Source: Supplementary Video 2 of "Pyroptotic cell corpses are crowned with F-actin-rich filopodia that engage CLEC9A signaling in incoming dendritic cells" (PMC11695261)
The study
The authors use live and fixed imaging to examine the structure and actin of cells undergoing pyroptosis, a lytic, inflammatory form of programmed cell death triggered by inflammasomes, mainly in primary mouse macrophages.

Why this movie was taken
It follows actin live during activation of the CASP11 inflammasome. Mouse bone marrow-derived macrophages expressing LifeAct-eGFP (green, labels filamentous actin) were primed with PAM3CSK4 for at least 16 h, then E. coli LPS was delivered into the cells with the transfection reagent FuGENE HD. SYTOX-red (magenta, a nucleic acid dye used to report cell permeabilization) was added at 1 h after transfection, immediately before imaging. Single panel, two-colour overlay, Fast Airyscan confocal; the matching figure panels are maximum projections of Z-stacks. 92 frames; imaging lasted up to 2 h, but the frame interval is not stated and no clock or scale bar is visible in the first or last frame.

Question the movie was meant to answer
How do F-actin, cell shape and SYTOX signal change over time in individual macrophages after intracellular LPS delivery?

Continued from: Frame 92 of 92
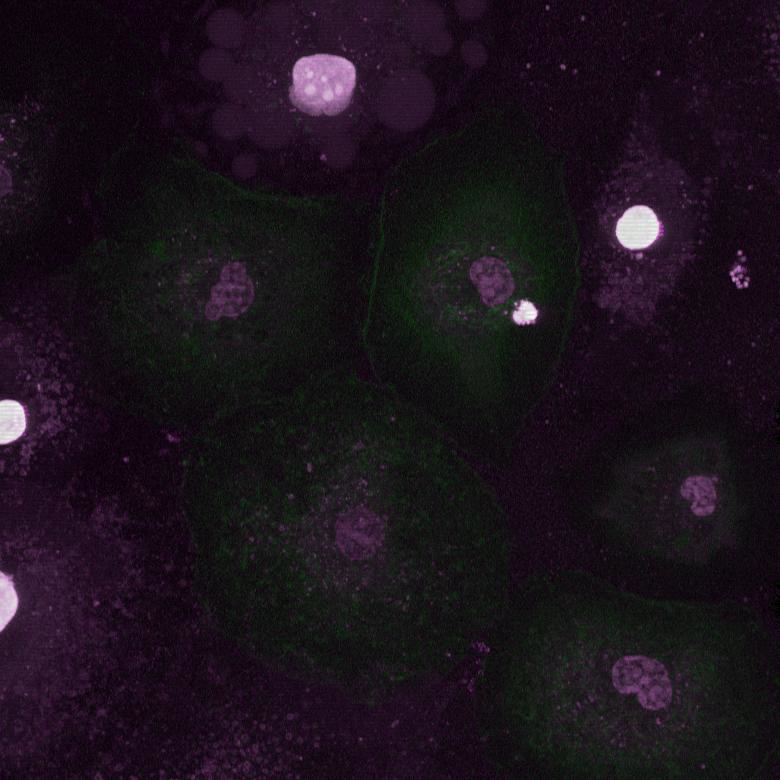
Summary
Primed macrophages keep their spread shape by constantly rebuilding cortical F-actin. Known from other work, cytosolic LPS activates caspase-11, gasdermin D pores follow, and NINJ1 can then drive rupture. The frame interval is unknown, so times are frame numbers within at most 2 h (at most about 80 s per frame), starting about 1 h after transfection. Three cells at the margins were probably permeable already at frame 1. Three more lysed one by one: the elongated cell (actin failing by frame 12, SYTOX from 14), the lower-left cell (39–40, then 41) and the uppermost cell (86–88, then 89). In each, LifeAct structure dissolved into haze, SYTOX then filled cytoplasm and nucleus, and LifeAct nearly vanished. Two ballooned conspicuously; the elongated cell barely did. The two earlier corpses lost their smooth cytoplasm gradually, keeping a grainy residue and a bright nucleus. The other intact cells, including the central macrophage, kept reshaping borders, with only slow nuclear brightening.

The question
The movie answers this partly. In all three cells seen dying, ordered F-actin was lost one to three frames before SYTOX entered, so by a few minutes at most. Shape then changed variably: the elongated cell narrowed, losing about 40% of its area without rounding up, while the other two formed large blebs. In the uppermost cell the actin folds dissolved before any bleb, and blebs and dye appeared together; in the lower-left cell small rounded bodies were present as actin failed. SYTOX signal rose quickly in cytoplasm and nucleus, and kept climbing in the nucleus. Diffuse LifeAct alone did not predict death, since the central macrophage survived it. The same order, smooth LifeAct and then SYTOX, appears in the paper's nigericin movie with the same reporters. Three cells, an unknown interval and no untreated control limit timing and cause. Late LifeAct loss may be reporter leakage, and pores, caspase-11 and NINJ1 were not imaged.

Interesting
First, corpses lost their smooth SYTOX-stained cytoplasm at very different rates and without a sudden step: the elongated cell's ends halved over about 13 frames (17–30), the lower-left blebs faded out of step from about frame 48, the bottom corpse dimmed over about 50 frames, and a corpse in the nigericin movie kept its stain for some 40 frames. Leak size, RNA breakdown or NINJ1 could set the rate. I am fairly sure of the gradual loss, not of the mechanism. Test: image a large cytosolic protein and LDH release with SYTOX in Ninj1-deficient or glycine-treated macrophages.

Second, blebbing differed greatly between cells (frames 16, 48, 92). Cortex–membrane attachment or the rate of pore formation may set how far the membrane swells. The difference is clear; its cause is speculative. Test: label ezrin and gasdermin D, alter external osmolarity, and compare bleb size.

Third, all the intact nuclei followed brightened slowly, roughly three- to sixfold over the movie, and the uppermost cell's gained most before it lysed. This could be slow dye uptake by any cell or sublytic damage. Confidence is low: one such cell, with focus and nuclear rotation contributing. Test: follow nuclear SYTOX and volume in 3D with a membrane-permeant DNA dye, in Casp11-deficient and mock-transfected macrophages.

